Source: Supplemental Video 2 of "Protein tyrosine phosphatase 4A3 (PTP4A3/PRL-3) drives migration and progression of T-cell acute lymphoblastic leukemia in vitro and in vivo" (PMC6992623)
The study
The authors ask what the phosphatase PRL-3 does in T-cell acute lymphoblastic leukemia (T-ALL), using human cell lines, mouse xenografts and a Myc-induced zebrafish model. One-cell-stage CG1 zebrafish embryos are injected with rag2:Myc and rag2:mCherry, with or without rag2:prl-3. The rag2 promoter drives expression in lymphocytes. Fish are checked from 21 days post-fertilization, every 3 days, on a fluorescence stereomicroscope (Nikon SMZ25).

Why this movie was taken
It is one of two videos used to examine labelled leukemia cells in the vessels of the tail fin. By its caption, this fish is from the Myc group (rag2:Myc + rag2:mCherry, no added prl-3); nothing printed in the frames confirms this. Single panel, single channel: red is mCherry, marking the T-ALL cells. The view is of the tail and tail fin. Fish age, frame interval, duration and scale are not given; there is no clock or scale bar. Many frames are duplicates (about 177 distinct of 461).

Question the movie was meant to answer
Where is mCherry signal seen in the tail and tail fin, and does any of it change position relative to the tissue during the recording?

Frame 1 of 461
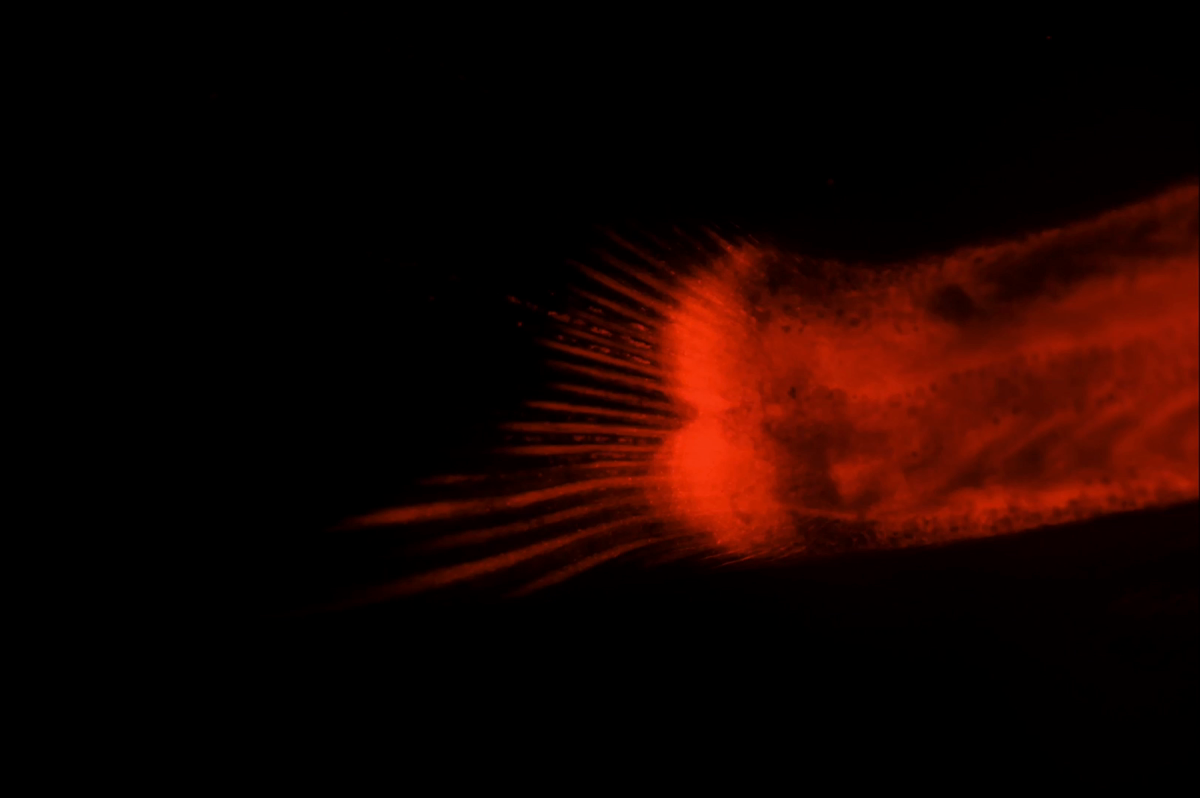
The subject is the tail of a young zebrafish in which the rag2 promoter drives Myc and mCherry in lymphocytes. In this model, Myc transforms T-cell precursors in the thymus, and the leukemia cells can later spread into other tissues and the blood. By its caption, this fish lacks added prl-3, so it shows what Myc-driven disease does alone.

In zebrafish tail fins generally, an artery runs within each bony ray and veins return blood through the softer tissue between rays. Labelled cells carried by blood should therefore travel along the rays' long axes, whereas cells lodged in tissue should stay put.

mCherry-range signal already extends far from the thymus. It is strongest as two lobes across the fin base, continues along the rays and spreads diffusely through the tail stalk, where dark spots are probably melanophores blocking light. This pattern fits heavy infiltration, but bone or skin autofluorescence and out-of-focus light could contribute, and single cells cannot be resolved there. Between several rays, short granular streaks lie parallel to them. These could be leukemia cells in inter-ray vessels, or stationary infiltrates or autofluorescent pigment cells. One frame cannot establish flow; movement relative to the rays would separate these possibilities.

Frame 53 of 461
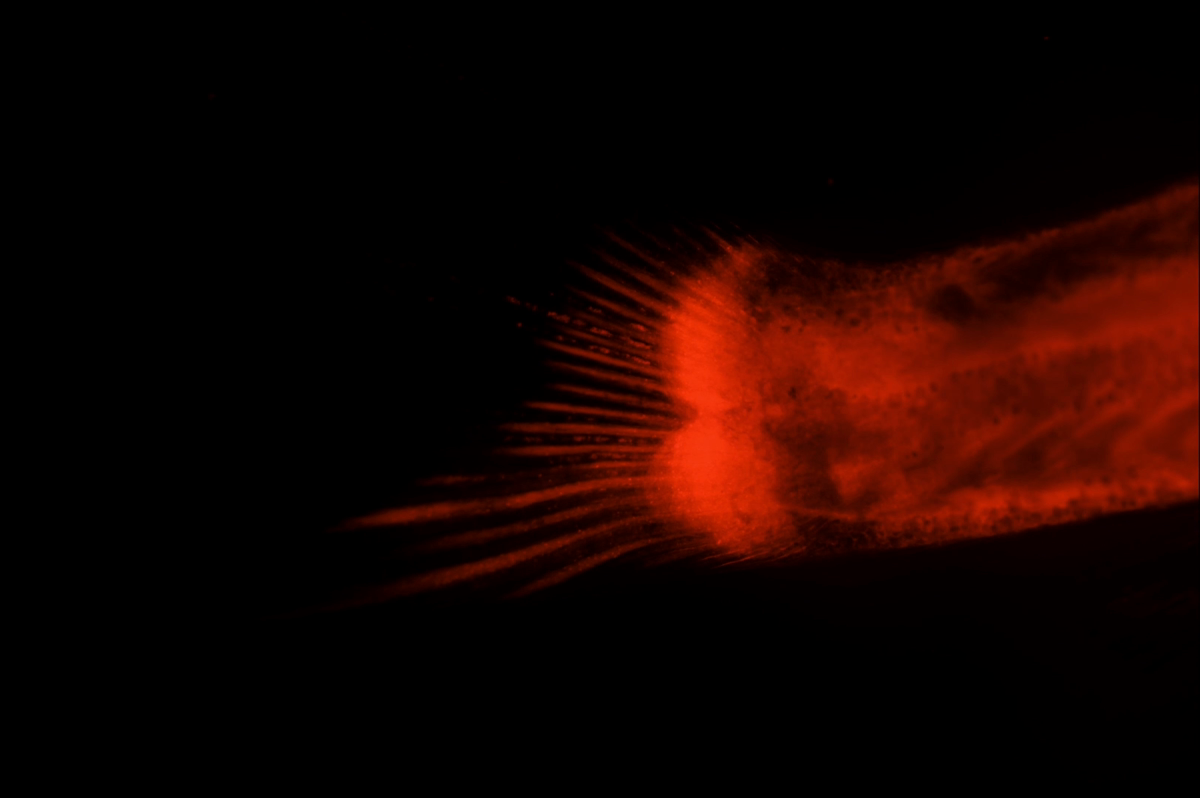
Most of the labelled material in the fin holds its place over this interval. The short granular streaks between the dorsal rays keep the same positions, spacing and outlines relative to the rays, as do the two lobes at the fin base and the diffuse signal in the tail stalk. This weakens the idea that the streaks are leukemia cells carried freely by blood. They are more likely stationary, either T-ALL cells lodged in inter-ray tissue or stalled in small vessels, or autofluorescent pigment cells; the single channel cannot tell these apart.

The finer puncta between the central and ventral rays are stationary too. Once the slight dorsoventral sway of the whole fin is allowed for, none appears, vanishes or moves along a ray, so nothing here shows flow. Circulation is not excluded: the picture is renewed only every ten frames, zebrafish blood cells can cross a fin vessel quickly, and sparse, dim or blurred cells could be missed.

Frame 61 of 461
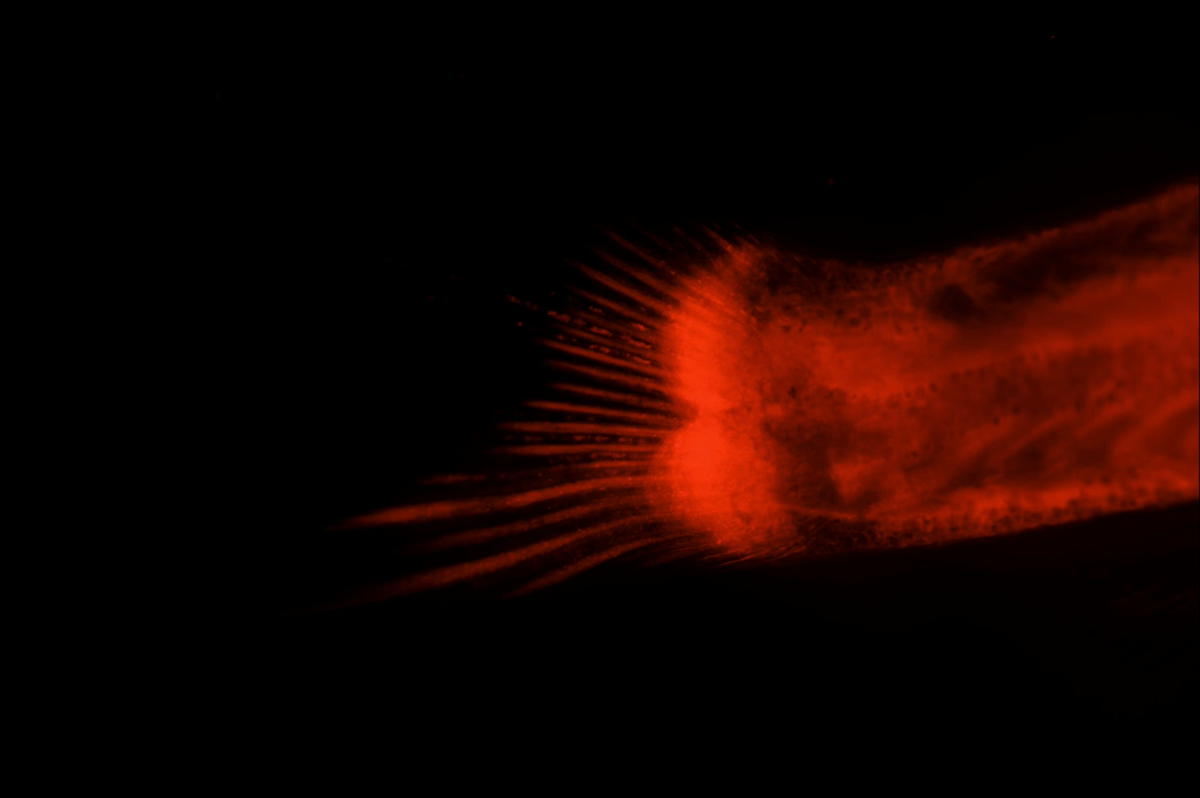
The labelled material again shows no resolvable net movement through the fin. The granular streaks between the dorsal rays keep their order and spacing, as does the row between two central rays. Several discrete puncta, including one beside a ventral ray and an isolated one beyond the dorsal streaks, also stay in register with their neighbours. They are poor candidates for cells drifting in blood. They could be T-ALL cells lodged in tissue or held in small vessels, or autofluorescent pigment cells.

The smaller specks along the ventral rays hold their places as well, and no new one enters between them. A labelled cell carried by blood would be expected at a different place in each new image, so this argues against many such cells in the fin. It does not show that blood flow has stopped: this interval holds one image change, unlabelled blood would be invisible, and sparse or dim cells could be missed.

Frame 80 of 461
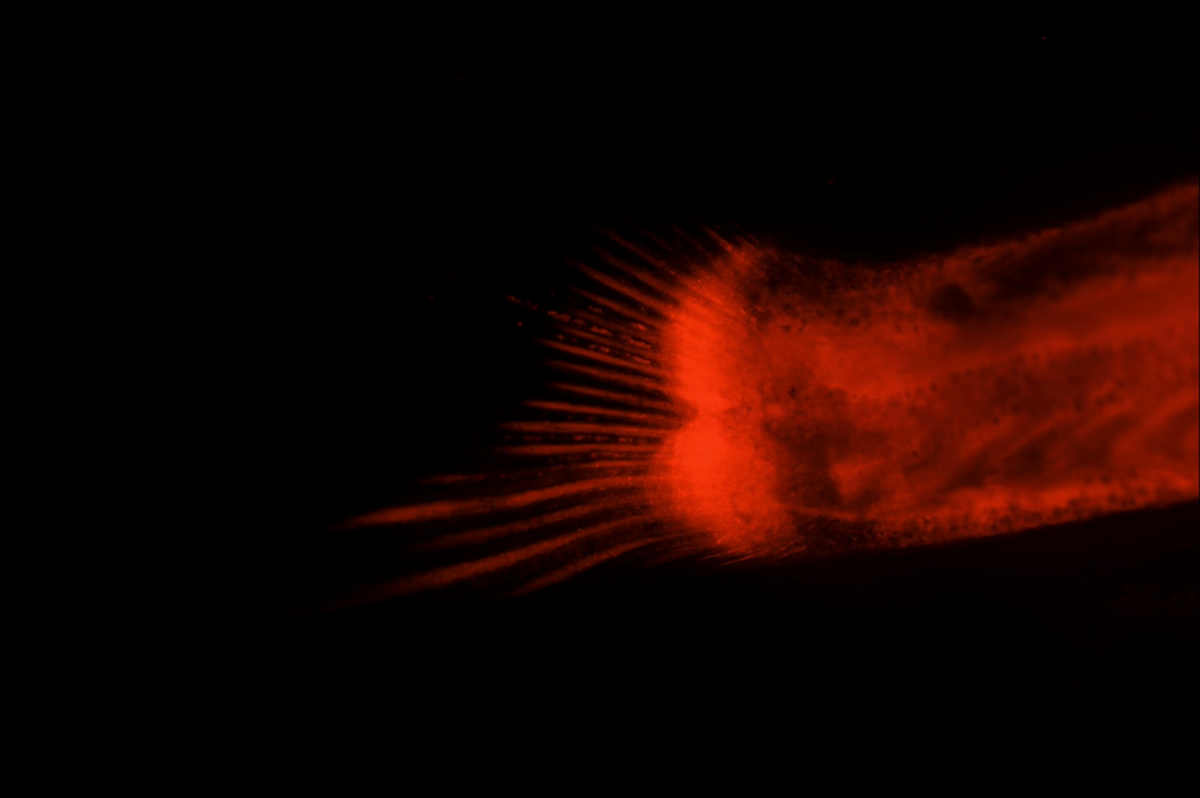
The tail shows no resolvable change over this interval, and the stillness extends clearly to the stalk. Oblique bands of signal there, probably following the boundaries between muscle segments, keep their shape. The brighter strip along the ventral edge and the dark spots over it, probably melanophores, also stay in register. The muscle is not visibly contracting, as expected if the fish is anaesthetised, so movement of a labelled cell against this background would not be masked by body motion.

No such movement is seen: the dorsal inter-ray streaks and the ventral puncta hold their places, which again fits lodged T-ALL cells or fixed autofluorescent cells. The stalk signal does not fluctuate from one image to the next along any vessel-like line, as it might if separate labelled cells were streaming through a major vessel. It therefore looks more like stationary infiltrate or autofluorescence. Cells deep in the tissue would be dimmed and blurred, however, so a faint or very dense stream cannot be ruled out.

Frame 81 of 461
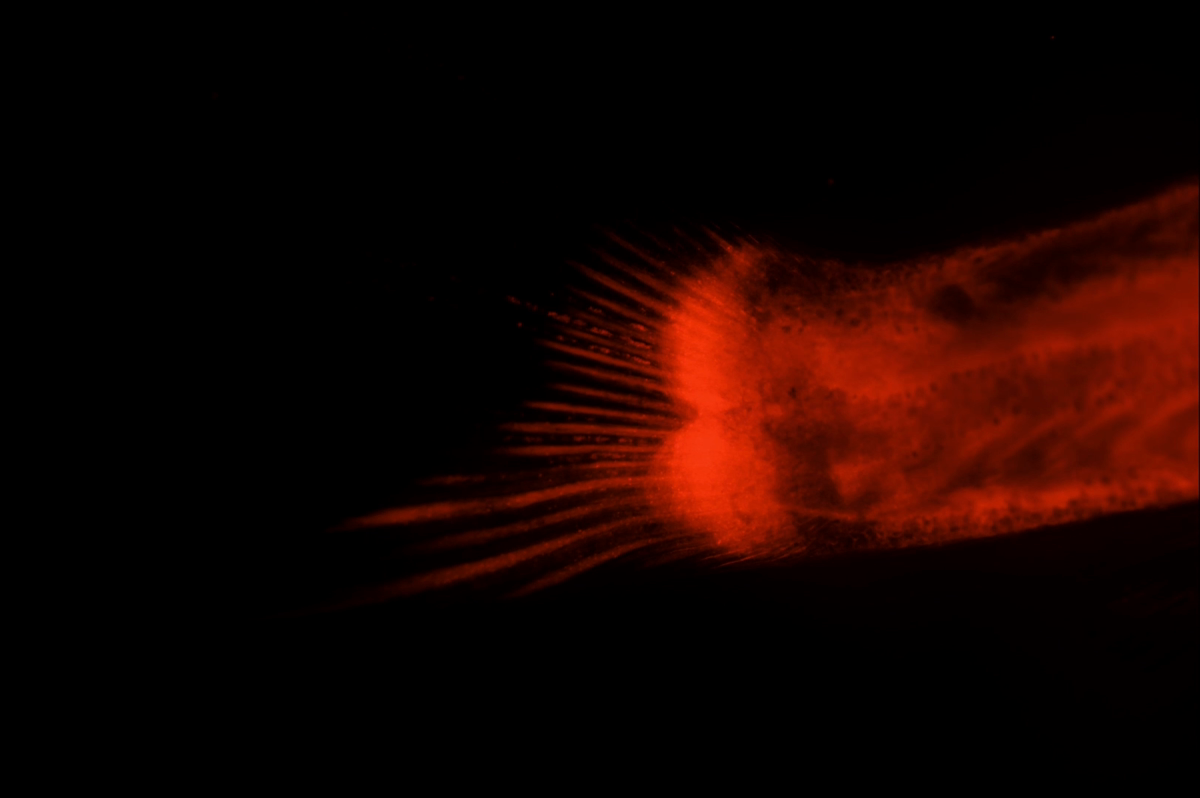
The tail shows no resolvable change across this step from one image to the next. A slight ventral offset is shared by the rays, the granular streaks, the ventral puncta and the isolated punctum beyond the dorsal streaks, and is a little larger in the fin than in the stalk. That is a small movement of the whole tail or stage, not transport of cells through it.

A labelled cell moving slowly through a fin vessel should reappear a little further along the same line. No punctum, bright or faint, does this, so these structures still look like lodged T-ALL cells or fixed autofluorescent cells. No speck along the ventral rays is left unmatched either, so this step gives no sign of cells jumping too far to pair. Circulating leukemia cells that are sparse, dim or blurred by speed are not excluded.

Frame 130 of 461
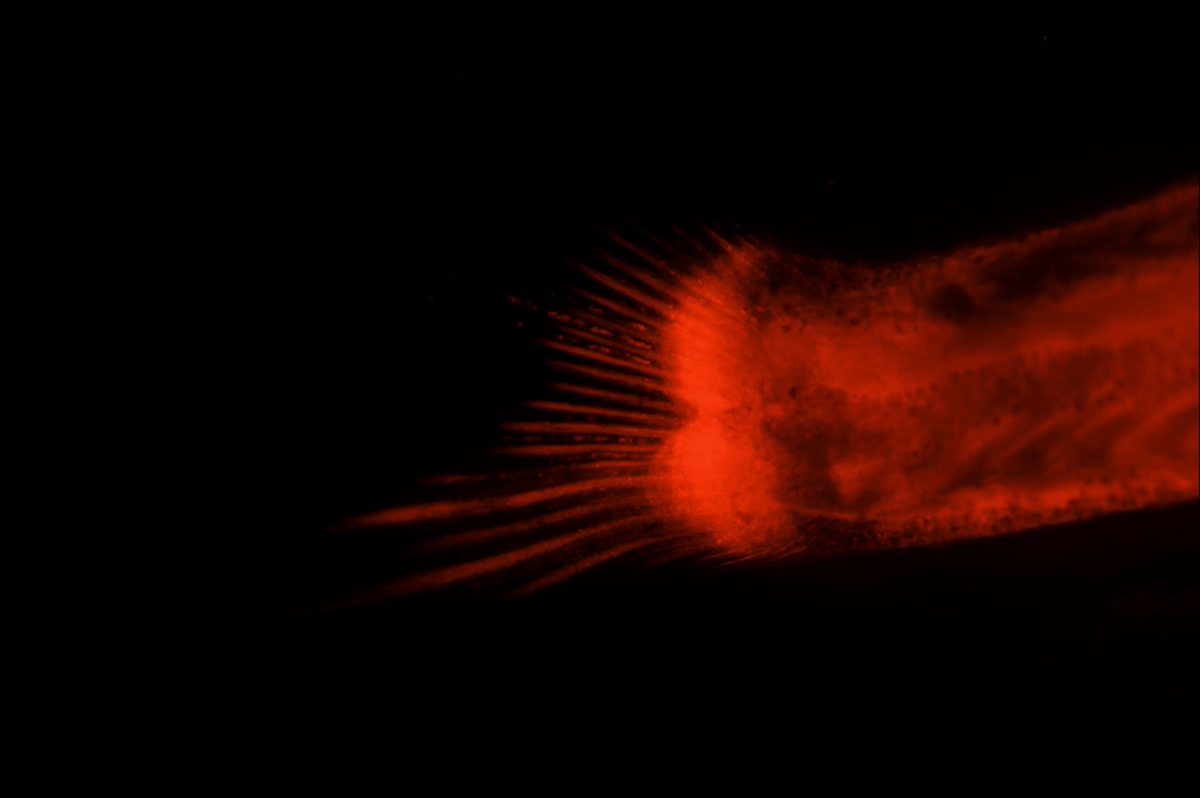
The labelled material in the fin again shows no resolvable net transport. The dorsal inter-ray streaks, the row between the two central rays and the isolated punctum beyond the dorsal streaks keep their order and spacing throughout this longer interval. Signal at the fin base and in the stalk neither builds up nor clears visibly, so there is no sign of labelled cells accumulating or leaving in bulk.

This persistence argues against the streaks being cells carried by flowing blood, but not against slow crawling. Leukocytes in other zebrafish tissues typically crawl only micrometres per minute, which a short recording at this magnification could miss. Lodged T-ALL cells and autofluorescent pigment cells therefore both remain possible.

The gaps between the ventral rays also stay the same: the small specks there persist in every image and no new one passes among them. Labelled cells circulating in any number should have been caught at changing positions, so if they are present in the fin they are few or dim.

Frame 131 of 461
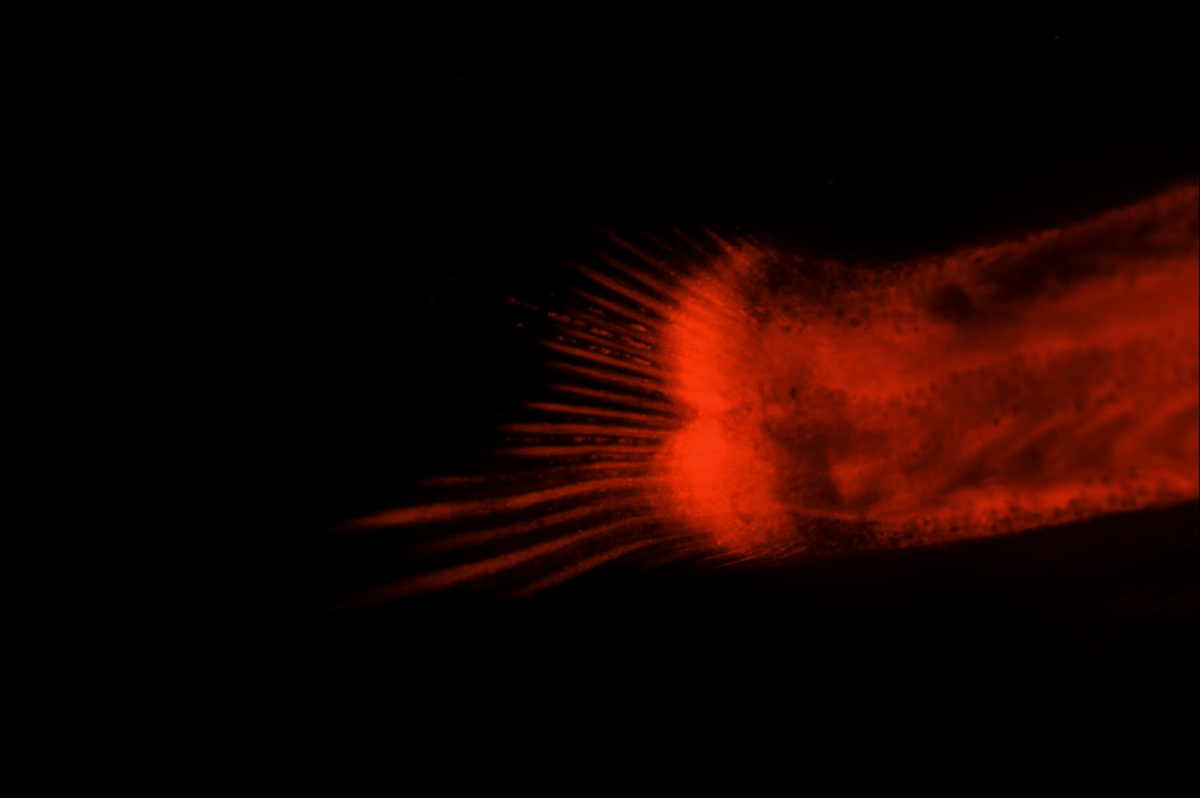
The tail shows no resolvable change across this step between two images, and the labelled cells or deposits in the fin stay fixed relative to the rays. The dorsal granular streaks, the central inter-ray row, the isolated punctum beyond the streaks and several small puncta on or beside the ventral rays all keep their spacing. A slight ventral offset is shared by these structures and the rays, so it reflects the whole fin or stage rather than cells moving through tissue.

Even small ventral puncta can thus be matched one-to-one, which extends the stationary group beyond the large streaks. They could be T-ALL cells lodged in tissue or held in small vessels, or autofluorescent cells. No punctum is left over that might be a cell in transit. This step gives no positive evidence of circulating labelled cells, but it cannot exclude sparse, fast or dim ones.

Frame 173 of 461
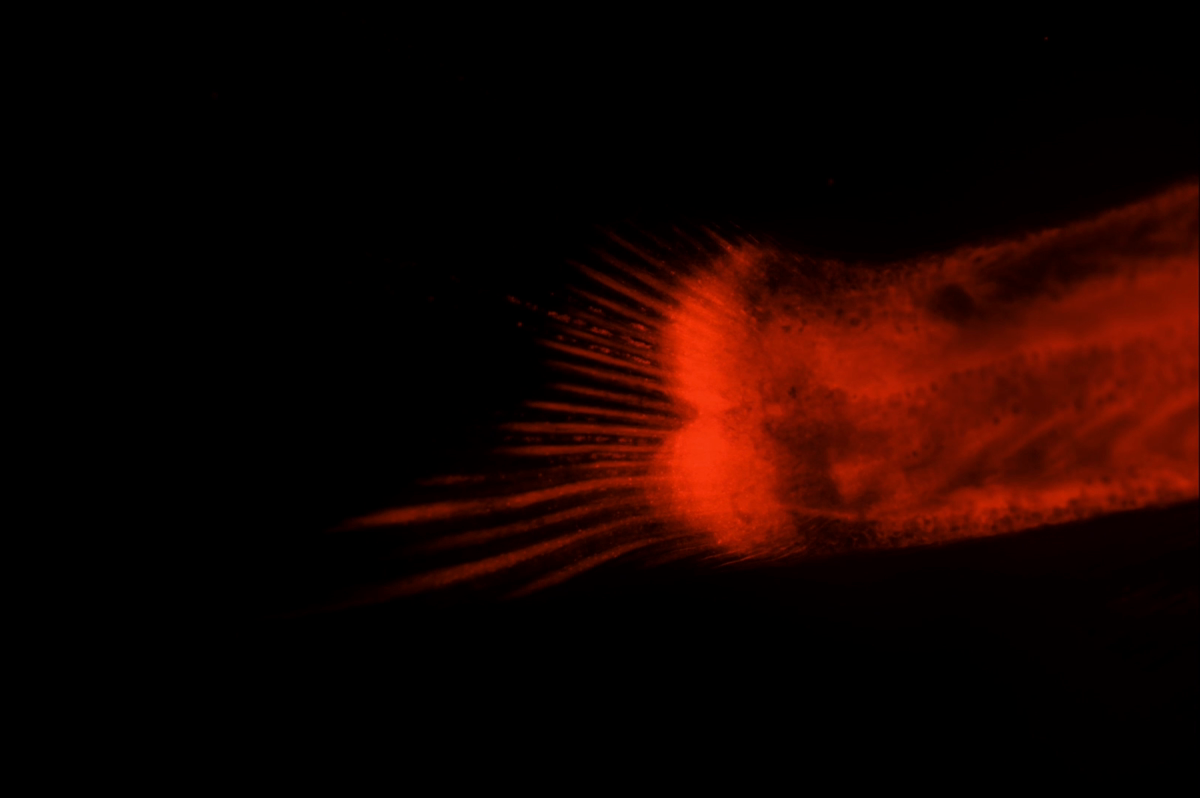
The tail shows no resolvable net movement of labelled material over this interval. The dorsal granular streaks, the row between the two central rays, the isolated punctum beyond the streaks and the ventral puncta keep their order and spacing. This again fits T-ALL cells lodged in tissue or held in small vessels, or fixed autofluorescent cells.

The rays add a little evidence: their signal stays smooth and continuous, with no bright cluster or gap travelling along them. A dense, unresolved stream of labelled cells in the ray arteries could look like this, but so could ray-bone autofluorescence or stationary infiltrate, so ray brightness alone should not be read as leukemia cells in blood.

The small specks between the ventral rays neither move nor change. Sparse, fast or dim circulating cells remain possible, but this interval gives no positive evidence for them.

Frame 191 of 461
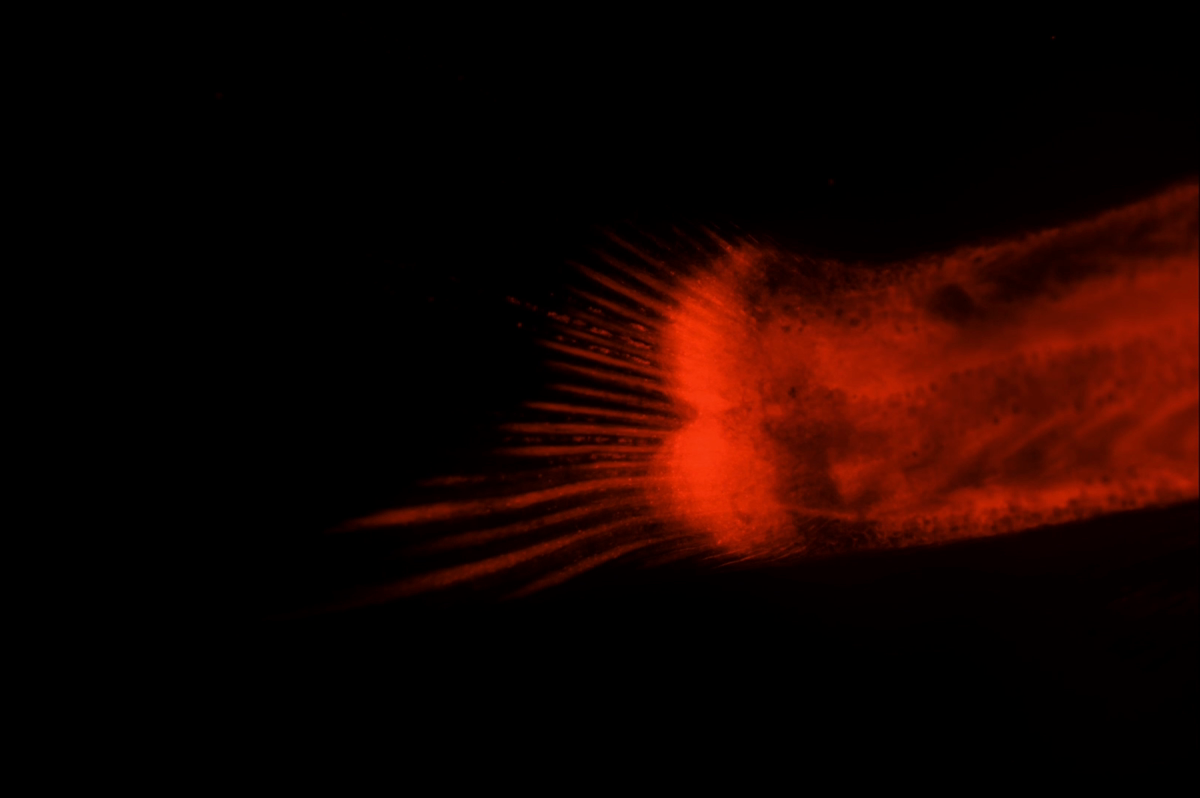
The labelled material in the fin again shows no resolvable net movement. The granular clusters between the dorsal rays, the row between the two central rays and the isolated punctum beyond the dorsal streaks keep their order and spacing. Any tiny offset is shared with the rays, so it reflects the whole fin or stage.

The clusters also keep their outlines and the dark gaps between them, with no granule visibly joining or breaking away. If they are T-ALL cells, they are therefore probably held firmly in tissue or small vessels over this interval, rather than being passed along by blood. Fixed autofluorescent pigment cells would look the same.

The specks on and between the ventral rays are equally constant. The one change is in the ventral stalk, where a very faint speck, about a fifth as bright as a typical fin granule, brightens among the melanophore-like spots around frame 181. It could be a cell crawling or coming into focus, or debris on the skin; it is not a stream of circulating cells.

